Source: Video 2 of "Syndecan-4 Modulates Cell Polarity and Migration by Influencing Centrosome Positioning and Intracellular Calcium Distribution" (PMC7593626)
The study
The authors stably reduce syndecan-4, a cell-surface proteoglycan, with shRNA in cultured C2C12 mouse myoblasts and study movement, polarity, actin and calcium.

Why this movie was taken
It shows the control line carrying a scrambled shRNA, for comparison with non-transfected and knockdown lines. Cells were grown in a two-well silicone insert that leaves a 500 µm cell-free gap, kept in serum-reduced medium for 24 h to suppress division, and filmed after the insert was removed. Greyscale shows nuclei stained with Hoechst 33342; cell bodies are not labelled. Single panel, 20x objective, images every 20 min for 8 h; one second of movie is 1 h. Hours are printed at lower right (1h to 8h). No scale bar. The first frame is dim, label included, so video fading may affect brightness.

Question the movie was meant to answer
How do the nuclei of control myoblasts change position relative to the gap over 8 h?

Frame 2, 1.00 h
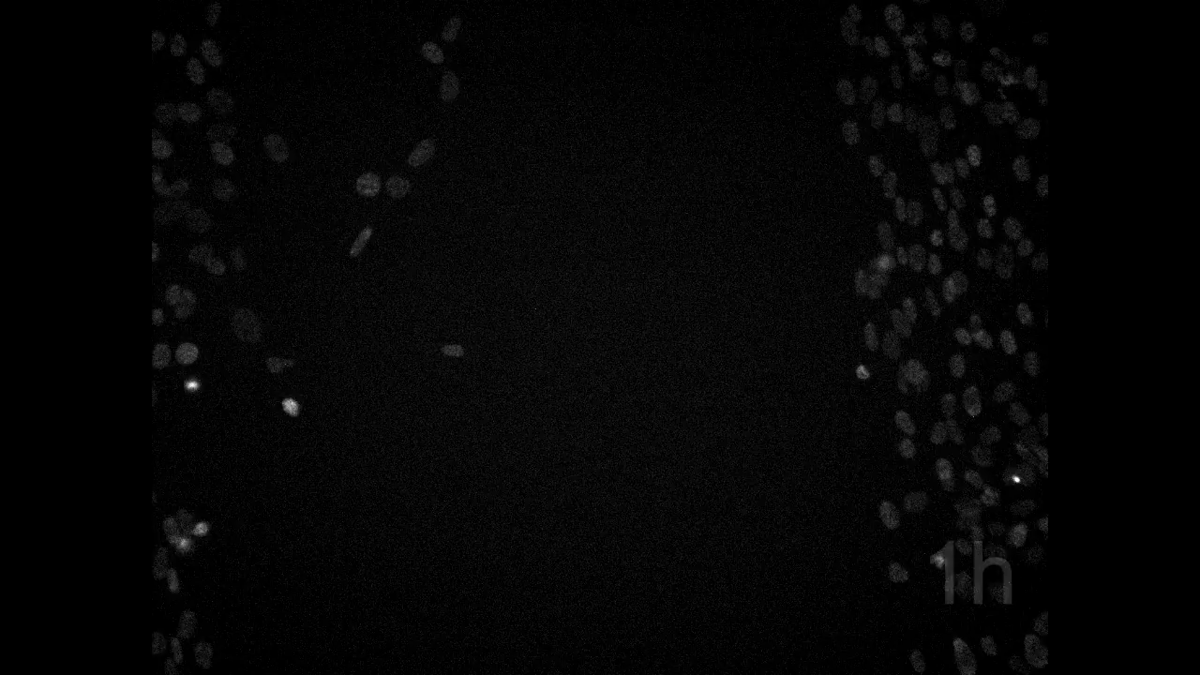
These are C2C12 myoblasts, mouse muscle precursors that in regenerating muscle must crawl to the injury before they fuse. Removing the insert gives both sheets a free edge. In migrating cells generally, Rac1-driven actin pushes out a lamellipodium, new integrin adhesions grip the substrate, and myosin pulls the rear and nucleus along. Syndecan-4 binds matrix through its heparan sulphate chains and works with integrins, feeding into PKCα and Rac1 to help set where the front forms. These cells carry a scrambled shRNA, so syndecan-4 should be intact and their advance supplies the baseline for the knockdown. Hoechst marks only nuclei, so protrusions extending ahead of them go unseen, and serum reduction means that gap filling should mostly reflect movement rather than division.

At the 1 h mark the gap is still wide open. One sheet is dense, its oval nuclei packed up to a fairly continuous margin; the opposite sheet is sparser, with a loose string of nuclei and one lone nucleus well ahead of it. Those may be early migrants or cells left there when the insert was lifted; one frame cannot say. A few small, intensely stained nuclei have compact chromatin, probably dying cells, though mitotic rounding is possible for some.

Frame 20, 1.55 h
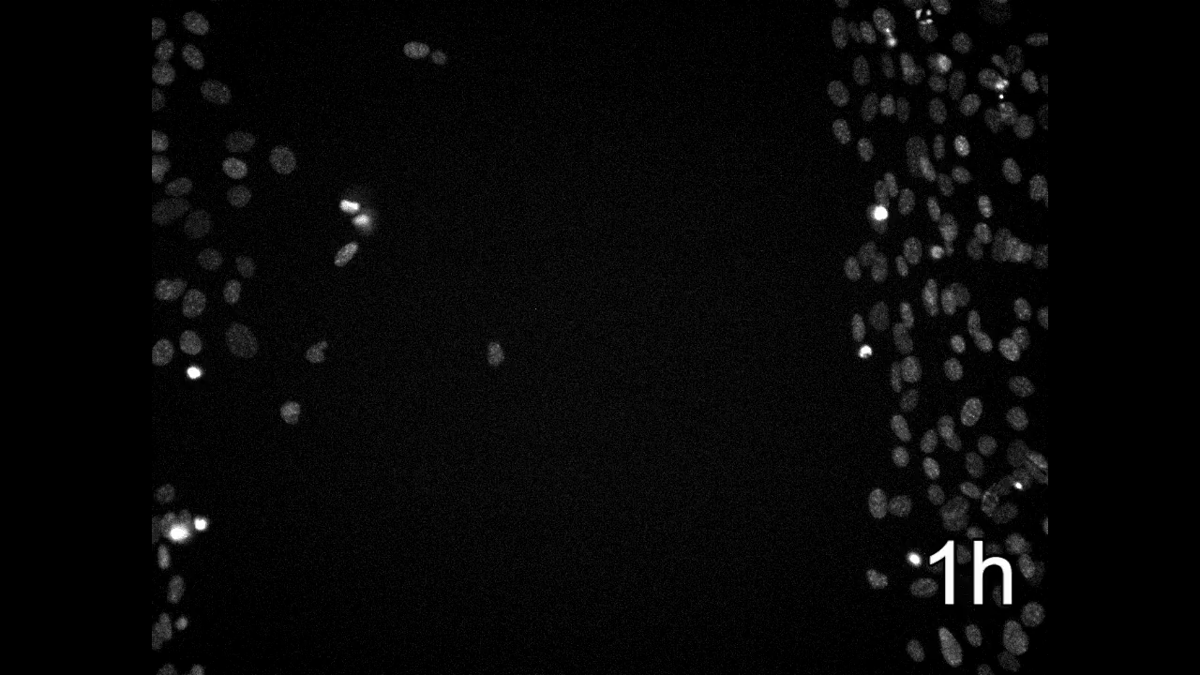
Single cells on the sparse side are already crawling into the gap, while the dense sheet's margin has barely moved. The lone leading nucleus shifted gapward early, by about one and a half nuclear lengths, then stalled, a stop-and-go pattern typical of mesenchymal migration, in which a cell must renew adhesions before hauling its nucleus again. An irregular nucleus behind it also moved forward.

Cells in the string divide and then draw together. One nucleus compacted into a narrow bar and another was briefly replaced by two small parallel plates, suggesting metaphase and anaphase, so serum reduction probably did not stop division completely. In the next exposure, the two round nuclei beside the plates left their places and an intense, hazy, partly out-of-focus clump appeared lower in the string. Hoechst signal in this area rose roughly in step with staining elsewhere, so these cells more probably pulled together and piled up than left.

Typical nuclei have roughly doubled in brightness, probably because the dye is still loading, so intense compact nuclei stand out more in the dense sheet partly for that reason. Crescent-like or fragmented chromatin there still fits apoptosis, possibly from low serum or Hoechst illumination. Contrary to my earlier suspicion, one intense nucleus on the sparse side has dimmed and looks ordinary, so it was probably not dying.

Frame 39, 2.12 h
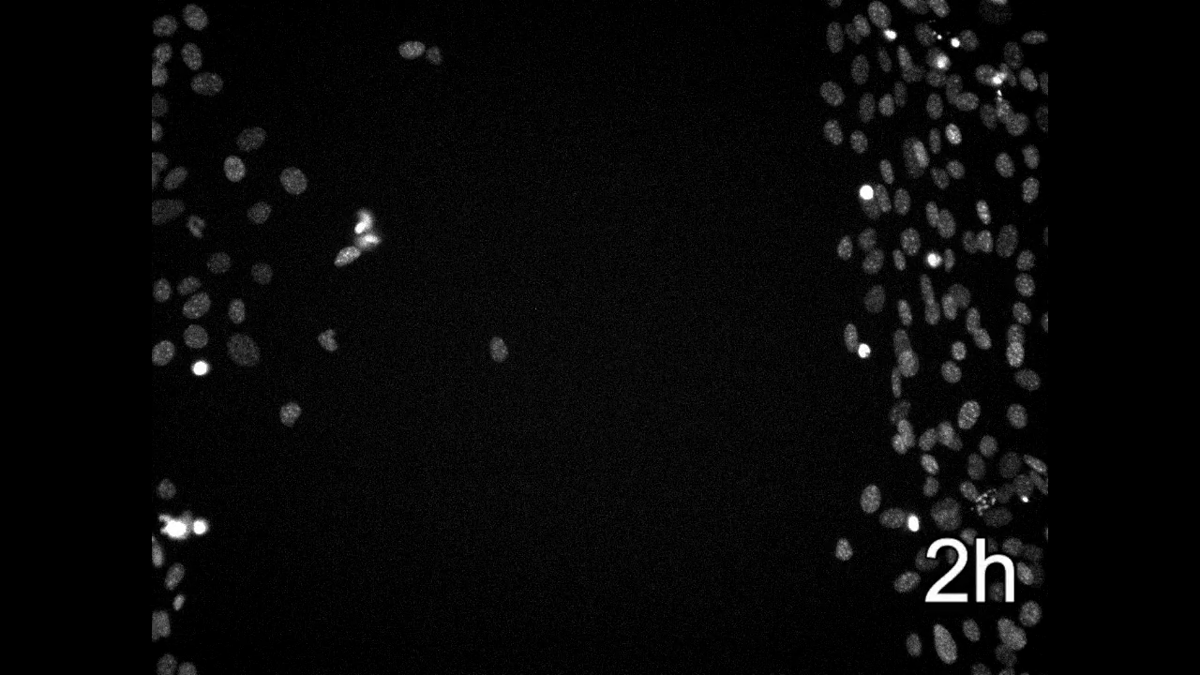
The dense sheet is only beginning to advance, mostly cell by cell. Nuclei along its margin have gained slightly on those behind, and one near the lower margin appears to have outrun its neighbours, leaving an uneven front; the two sheets together closed by less than a tenth of a nuclear length. Edge cells have free substrate ahead and neighbours behind, which probably biases their protrusions gapward; that polarity is inferred, since only nuclei are stained.

On the sparse side, several nuclei just behind the front moved gapward, as did the irregular one, whereas the lone leader crept only slightly and the two-nucleus group near the top did not advance. Crowding is therefore not required for movement, but direction and pace vary between cells.

The hazy clump has pressed against the neighbouring elongated nucleus and become irregular. It could be stacked, rounded cells, daughter nuclei re-forming among them, or dying cells. In the dense sheet, one pale nucleus has given way to separate chromatin grains, either prophase condensation or apoptotic fragmentation. Near the top, a fragmented nucleus has scattered further, favouring apoptosis there.

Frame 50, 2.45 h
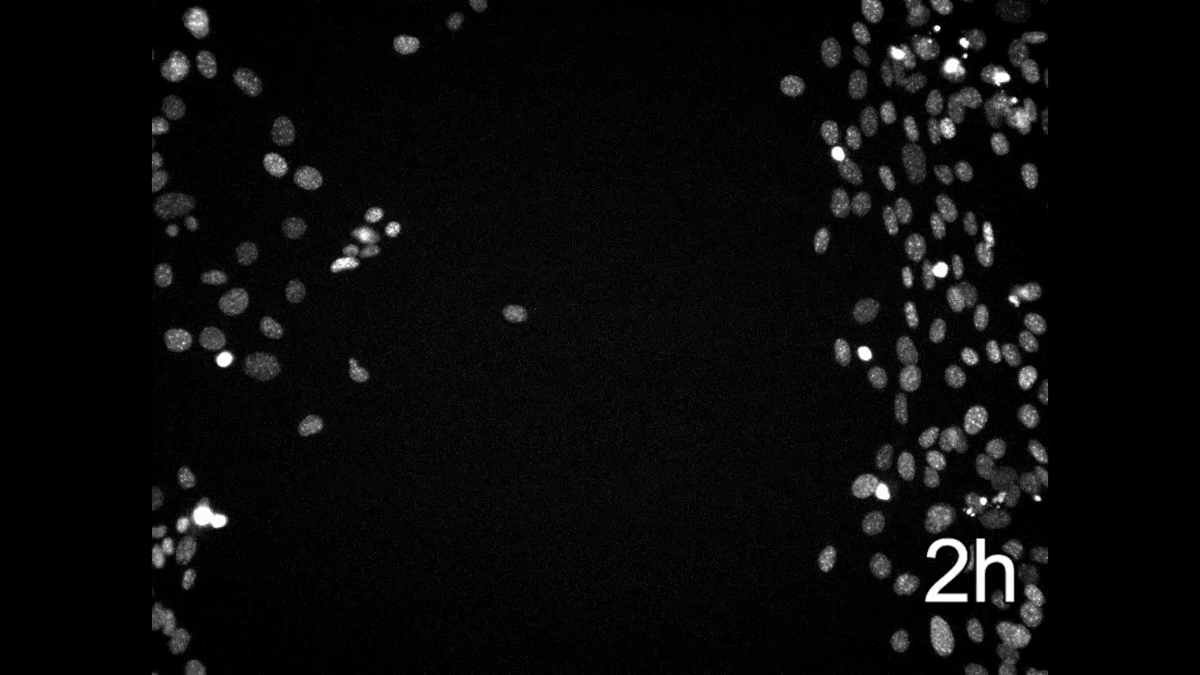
Both sheets are now advancing, and net migration is replacing isolated excursions. Most nuclei in the sparse sheet's upper and middle parts have moved gapward, and more have entered from behind; a small shift of the whole field toward the dense side exaggerates this and hides part of the dense margin's own progress, which is about as fast on average. Intense, compact nuclei in the sparse sheet travel with their neighbours, probably carried on living cells. The lone leader turned its long axis across the gap yet moved mostly along it, so its steering is less directed. In the dense sheet, individual cells near the upper and lower margin pull ahead of the rest, making a ragged front consistent with loosely coupled myoblasts.

Division continues despite serum reduction: in the sparse sheet, a ring-like nucleus has become two small separate bodies, probably daughters. The clump in the string has opened into about six separate, smoother bodies, roughly the number expected from the round nuclei and dividing cells that went into it. That favours piled-up cells spreading out again, some of them new daughters, over nuclear fragmentation. The chromatin grains in the dense sheet have instead gathered into scattered bright clumps, which favours apoptosis over prophase.

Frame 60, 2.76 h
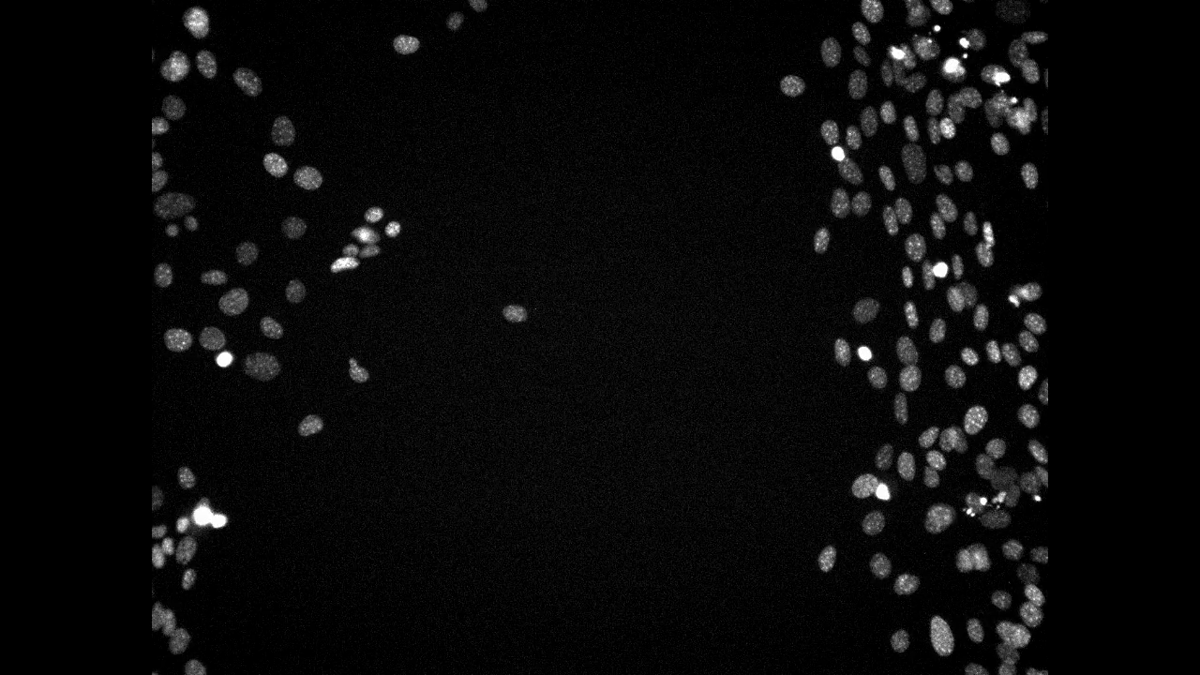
The myoblasts show no new movement: nuclei in both sheets, the lone leader, the small opened-out cluster and the fragmenting nuclei all keep the same position, shape and chromatin texture. This is not evidence of a migratory pause. Images were taken every 20 min, and this interval probably falls within one held exposure, so any crawling or chromatin change in that time went unsampled. It also leaves open whether the six bodies of the former clump go on spreading apart as ordinary nuclei.

The fading hour label uncovers nuclei behind the lower margin of the dense sheet, including a lobed group that looks like two or more overlapping nuclei. They were already there, so they are not new arrivals or divisions. Crowded neighbours or a binucleate cell could both produce that overlap, and with cell bodies unlabelled the two cannot be told apart.

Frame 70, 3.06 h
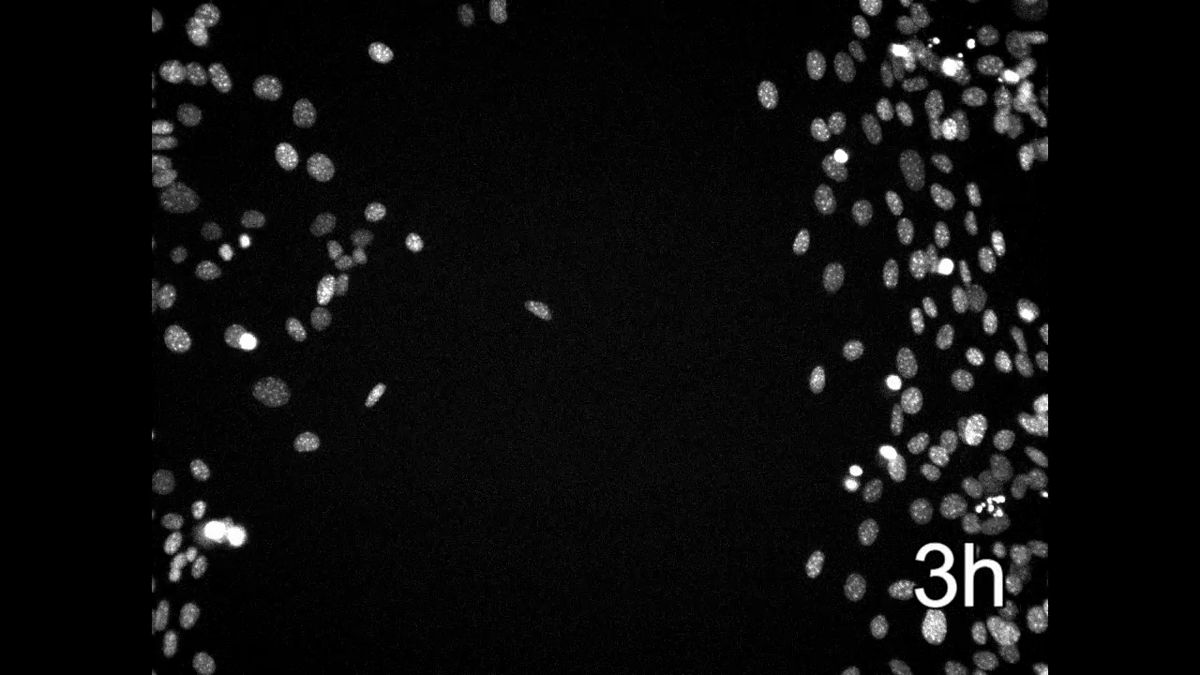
Both sheets are migrating into the gap again after the unsampled interval. Most nuclei in the sparse sheet's upper and middle parts have moved gapward, and now so has much of the dense margin, including its middle, where several nuclei have separated from the cells behind. The lone leader has renewed its advance across the gap with an elongated nucleus, as might occur when the nucleus is pulled along the traction axis; an isolated nucleus near the top instead moved back.

Division accompanies migration. In the sparse sheet, chromatin formed a compact bar, then two separated bodies, fitting metaphase to anaphase or telophase. At the lower dense margin, an oval nucleus brightened with textured chromatin and was replaced by a compact pair, probably another division; the intense nucleus beside it persisted.

The six bodies of the former clump have mostly dimmed and spread into ordinary-looking small nuclei while other nuclei kept brightening. That supports living cells unstacking and daughters decondensing, not fragmentation. The dense sheet's scattered clumps remain compact, still favouring apoptosis.

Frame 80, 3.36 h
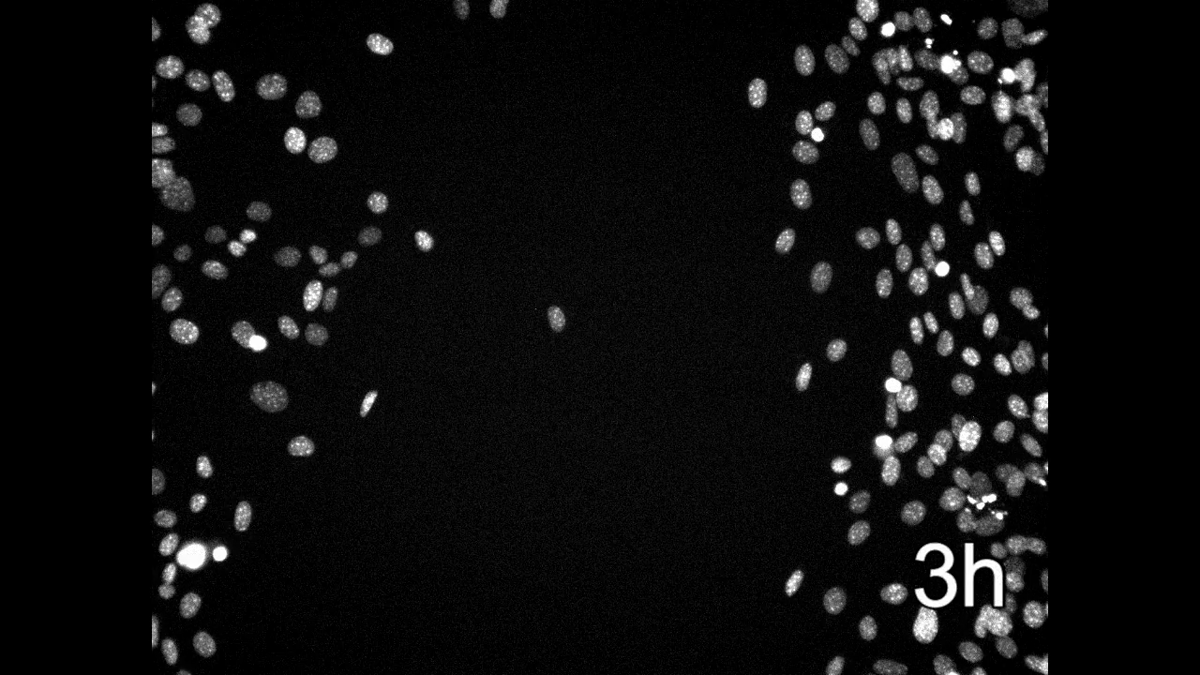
The dense sheet advances with its leading rows fastest. Nearly every marginal nucleus has stepped gapward, gaining about a third of a nuclear length on deeper cells, so spacing is opening behind the edge. That gradient, already present more weakly in the first steps, fits cells pulling themselves into free space more than pressure from behind.

The sparse sheet keeps approaching too. The whole field shifted slightly toward its side, so the backward look of its small-nucleus string is mostly not crawling. The lone leader advanced by more than half a nuclear length, a nearby front cell moved forward, and some upper cells moved mostly along the gap. The leader's nucleus has rounded and turned across its path, so nuclear elongation is a poor guide to its direction.

In the sparse sheet, two compact sister nuclei have dimmed and enlarged together, supporting completed mitosis. At the lower dense margin, only one of two compact bodies became a textured oval; sisters usually decondense together, so the still-intense one may be a dying neighbour and the pair's shared origin is less certain. Scattered apoptotic-looking clumps remain condensed.

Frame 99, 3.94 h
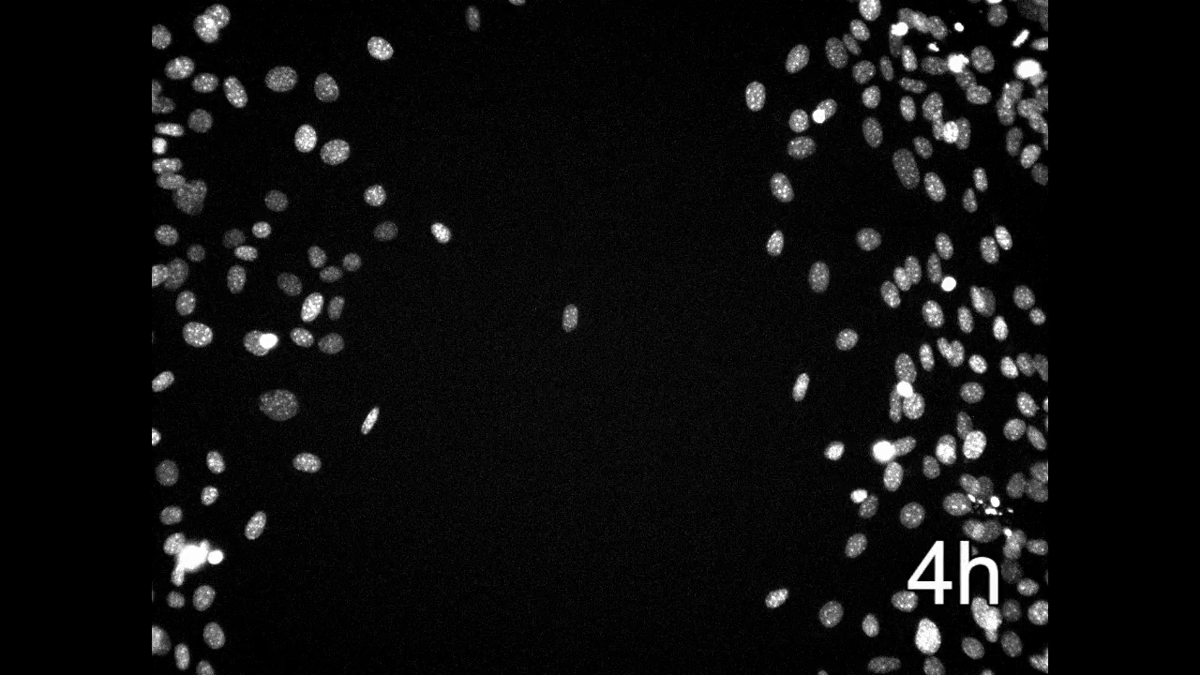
Both sheets keep approaching at about the same pace as in the previous step. The whole field shifted back toward the dense side, which makes the sparse sheet look fast and the dense margin look stalled. Judged against the cells behind them, the dense sheet's leading nuclei still gained about a quarter of a nuclear length, so their outward gradient persists. On the sparse side, the lone leader and the nearest front cell moved gapward, and more nuclei entered behind them. Single paths still differ: the small-nucleus string is mixed, and an elongated nucleus below it moved mainly along the gap.

The intense body at the lower dense margin has now become textured and less compact, moving away from its partner. That favours delayed decondensation of a true sister, making my dying-neighbour suggestion less likely. The sparse sheet's sister nuclei have also dimmed and separated further.

Near the upper dense sheet, a compact bar has appeared, possibly a metaphase plate. In the sparse sheet's lower part, the largest intense body has become lobed, suggesting fragmentation, though overlap is possible.

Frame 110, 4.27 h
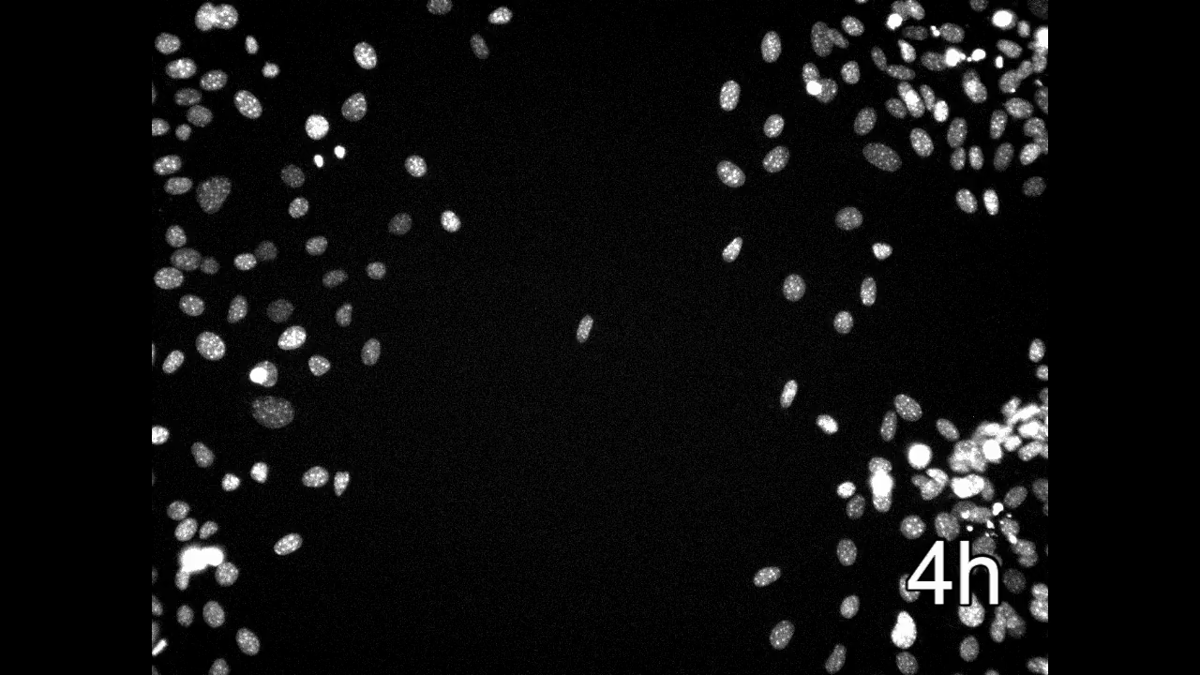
A patch of the dense sheet behind its leading cells has abruptly torn away from the substrate. Within one 20-min imaging step, some twenty nuclei vacated the area, and a heap of intense, overlapping, blurred nuclei appeared along its lower edge; it shifted only slightly afterward. Nuclei along the opposite, upper edge jumped the other way, by up to about one and a half nuclear lengths. This is not crawling. Recoil of both rims away from the opening probably means that actomyosin tension, balanced until then by adhesions, overcame them and the connected cells sprang back; disturbance of the medium could also have peeled them, but would less readily pull both rims apart. Some cells may have floated away. The leading cells stayed anchored ahead of the hole, so the retracted interior was more strongly coupled than my "loosely coupled" description of the margin implied.

Migration persists: upper margin cells of the dense sheet, the lone leader and several sparse-sheet front cells moved gapward. In the sparse sheet, two nuclei condensed, one into a bar, and each was followed by two small bodies, fitting two mitoses. The heap's brightness probably reflects stacking, not chromatin condensation.

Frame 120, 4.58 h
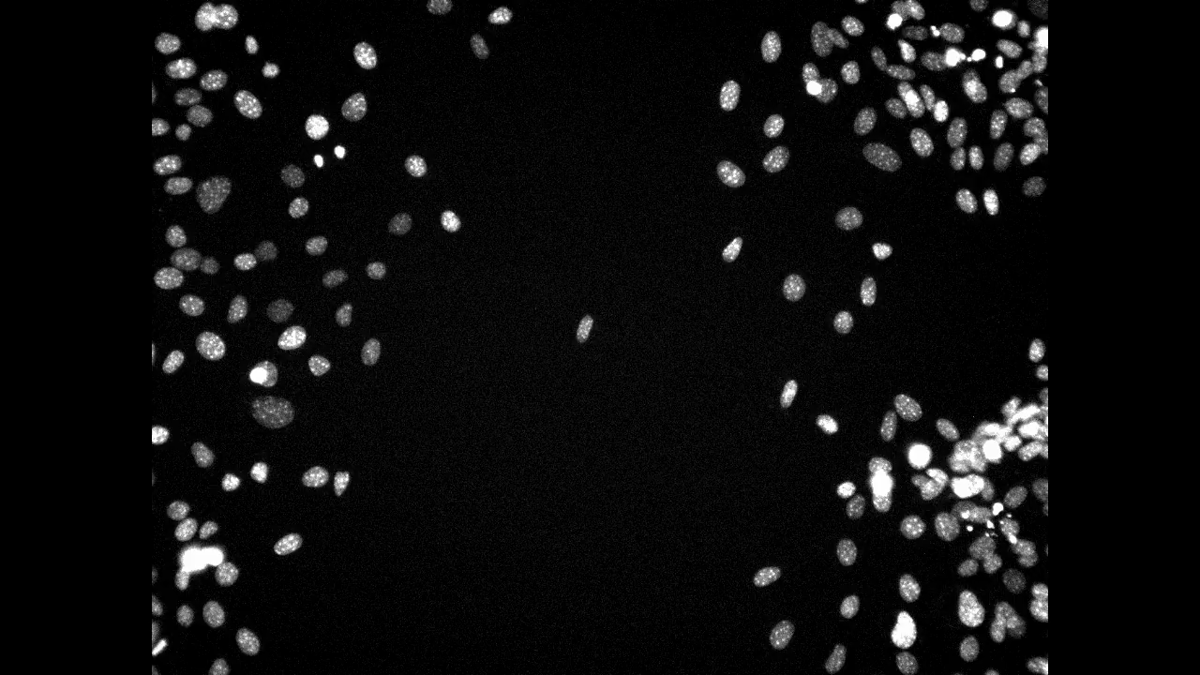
The myoblasts show no new movement: the heap of retracted cells, the lone leader, the marginal nuclei and the small condensed daughters all keep the same position and chromatin texture. As before 3 h, this interval probably falls within one held exposure, so it cannot show whether the torn patch is still recoiling, whether its cells are re-spreading, or whether neighbours are crawling into the vacated area.

The fading label does help define how far the tear reached. Below the heap, the dense sheet still holds sharply focused oval nuclei with ordinary speckled chromatin, some separate and some touching, including a small group of three. These cells probably remain flat and attached, so the detachment looks local, with its lower limit near the heap. They were hidden rather than newly arrived, and the touching nuclei could belong to crowded neighbours or to a multinucleate cell.

